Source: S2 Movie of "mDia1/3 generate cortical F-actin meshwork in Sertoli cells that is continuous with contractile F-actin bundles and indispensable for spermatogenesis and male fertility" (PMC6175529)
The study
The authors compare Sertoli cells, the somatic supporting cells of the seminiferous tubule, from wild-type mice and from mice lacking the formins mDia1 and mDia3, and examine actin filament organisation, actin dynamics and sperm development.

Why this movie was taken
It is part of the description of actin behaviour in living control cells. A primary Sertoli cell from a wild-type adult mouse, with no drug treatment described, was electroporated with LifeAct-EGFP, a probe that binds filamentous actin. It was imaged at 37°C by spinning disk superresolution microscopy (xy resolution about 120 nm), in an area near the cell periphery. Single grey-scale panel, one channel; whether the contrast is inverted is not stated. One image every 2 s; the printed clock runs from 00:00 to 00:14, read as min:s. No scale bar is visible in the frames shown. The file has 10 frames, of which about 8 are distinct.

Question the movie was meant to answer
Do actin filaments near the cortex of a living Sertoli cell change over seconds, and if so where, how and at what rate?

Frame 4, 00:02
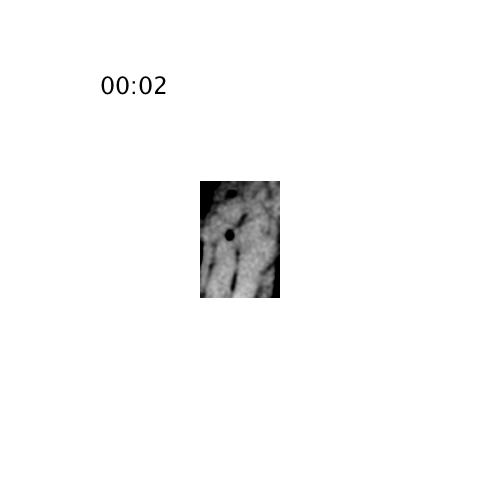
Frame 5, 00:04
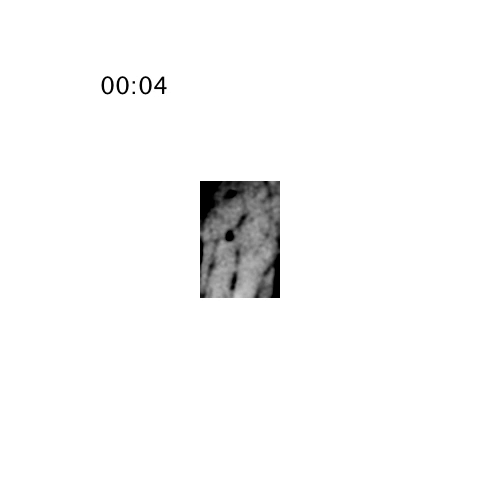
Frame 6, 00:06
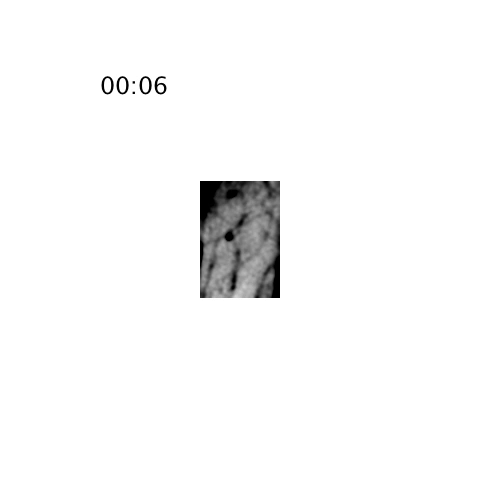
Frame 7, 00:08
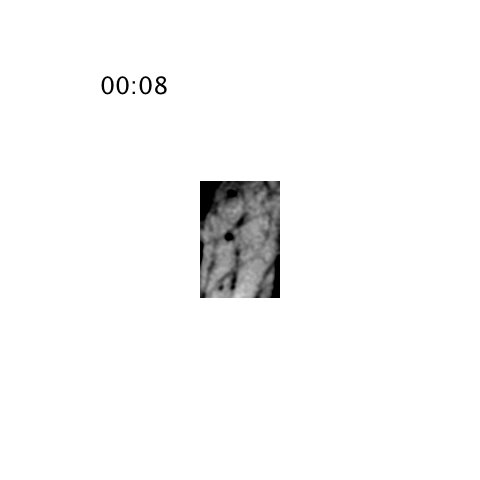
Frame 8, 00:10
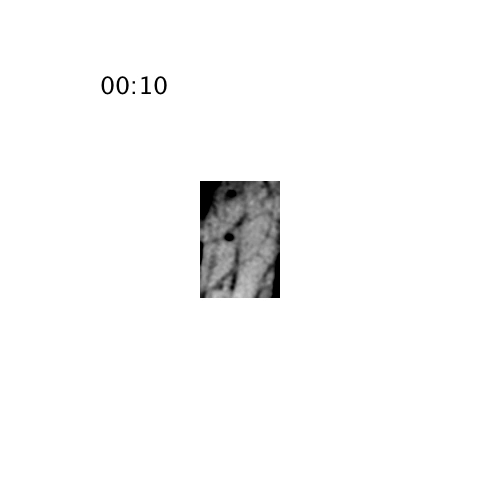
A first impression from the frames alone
A thin actin strand appears to lengthen in one direction and cross an existing bundle within about 8 s. Frames: faint LifeAct signal appears beside the far flank at 00:02, reaches into the sheet at 00:04, meets and crosses the long bundle at 00:06, and spans the next band by 00:08 to 00:10, while the main focus stays in place. Inference: ordered advance along one path fits assembly at a moving end better than bulk flow. The front is not stopped or turned by the older bundle, so it may pass above or below it. Known: formins can elongate filaments fast enough for this, but no formin is labelled. The part in the sheet is faint, so continuity between frames is uncertain.

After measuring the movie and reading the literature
Actin strand appears stepwise and crosses a bundle
In one event in one living Sertoli cell, a thin line of actin appears piece by piece along one path and shows up on both sides of an older cable within about six seconds; the authors already show this very event in Fig 3A as their example of fast actin growth.

Sertoli cells carry thick, steady actin bundles and a thin, fast-changing cortical mesh. The first reader saw a faint strand seem to grow from the far flank, across the sheet, over a long bundle and into the next band. This is one event in one cell. The grey scale is inverted, so actin is dark.

The main limit comes first. A blind search of the whole window finds most of the same route, but 12 of 65 shuffled frame orders score as high, and 4 of 65 also match its span in time. The order of appearance therefore rests on tests along a path taken from the authors' figure. On that path the far flank darkens at 2 s, the turn into the sheet at 4 s, and the sheet up to the bundle together with the band beyond it at 6 s, each beyond random lines in the same frames. An advancing onset fits almost as well as free onsets and much better than reverse or simultaneous onset. There is no drift, no overall refocus and no frame blending, and actin is gained without a matching loss alongside.

What is seen is stepwise appearance. A single growing tip is inferred. The crossing and the whole far band appear in one 2 s step; if one tip did that, it ran at about 1.6-1.7 um/s, close to the fastest filaments the authors plot. Afterwards the far band gains 1.7-fold to 2.9-fold while the sheet part changes little, which one filament should not do. The arms meet at the bundle within 0.26 um but bend by 11-25 degrees. A second strand leaving the bundle is a fair rival, since the authors show bundles continuous with mesh. Local tilt, sliding and any formin at the tip are untested.

The finding is not new. Fig 3A shows this exact event, with arrows on the tip and a coloured path across the same bundle, and the text cites this movie for fast elongation, with a 1.3 um/s group missing in mDia1/3-deficient cells. Tracking was manual. Figs 2 and 4 and S7 are fixed-cell images and do not show it. Fast thin filaments beside steadier bundles are also known in plants.

S1, the one other movie opened, gave no forward-time preference, so repetition is unproven. What remains unreported is small: crossing without visible delay and one-sided thickening, seen once.

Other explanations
1. Two or more strands that line up: one from the flank through the sheet, and another that branches, peels or grows from the bundle. For: the far band is stronger, appears at once, thickens alone, and meets the sheet arm at an 11-25 degree bend; Fig 4A shows bundles continuous with mesh filaments, so a strand leaving a bundle is ordinary. Against: onset on both sides in the same interval, near-zero offset. About 25%.
2. Local tilt into focus, or lengthwise sliding. For: whole-length onset of the far band in one step, no z-stack. Against: off-path sharpness and older bundle steady. Neither is excluded. About 12%.
3. Artefact (drift, frame blending, noise, path picking). Against: drift <=0.1 px, no blending, segment changes beyond random lines. For: the order is not singled out by blind search. About 3%.
4. Bulk flow: thick bundles do not move, no paired loss. <2%.

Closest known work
PMC6175529 (source; opened): same event, same path, same reading; adds population speeds, the knockout comparison and mDia3 single molecules at 1.38 um/s. Left over: crossing without visible delay and one-sided thickening, 1 event.
PMC3426786 (opened; nearest outside paper, plant review): thin cortical filaments polymerise at 1.7 um/s beside more stable bundles. Same contrast, different organism; crossing not described in the passages read.
PMC5539652 (opened; speckle review): the passages read only list Higashida et al. 2004, 'Actin polymerization-driven molecular movement of mDia1 in living cells'; the primary paper was not opened.
PMC13632457, PMC11524191 (opened): mDia1/3 and related formins in the cortex of other cells, citing the source for Sertoli cells; no matching crossing event in the passages read.
PMC6368602 (abstract in search only): software tracking elongating and intersecting actin filaments.

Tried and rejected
Path-search score against random frame orders: not significant (12 of 65; 4 of 65 with span). S1 path search: no forward preference in 5 windows. Locating S2 inside S1: poor matches, best NCC 0.74 at the smallest scale tried, so no earlier frames. Frame blending at 6 s: tested because the far band is at about half strength there, rejected. Centre-contrast values beside the dark bundle are biased by the bundle, so temporal differences were used.

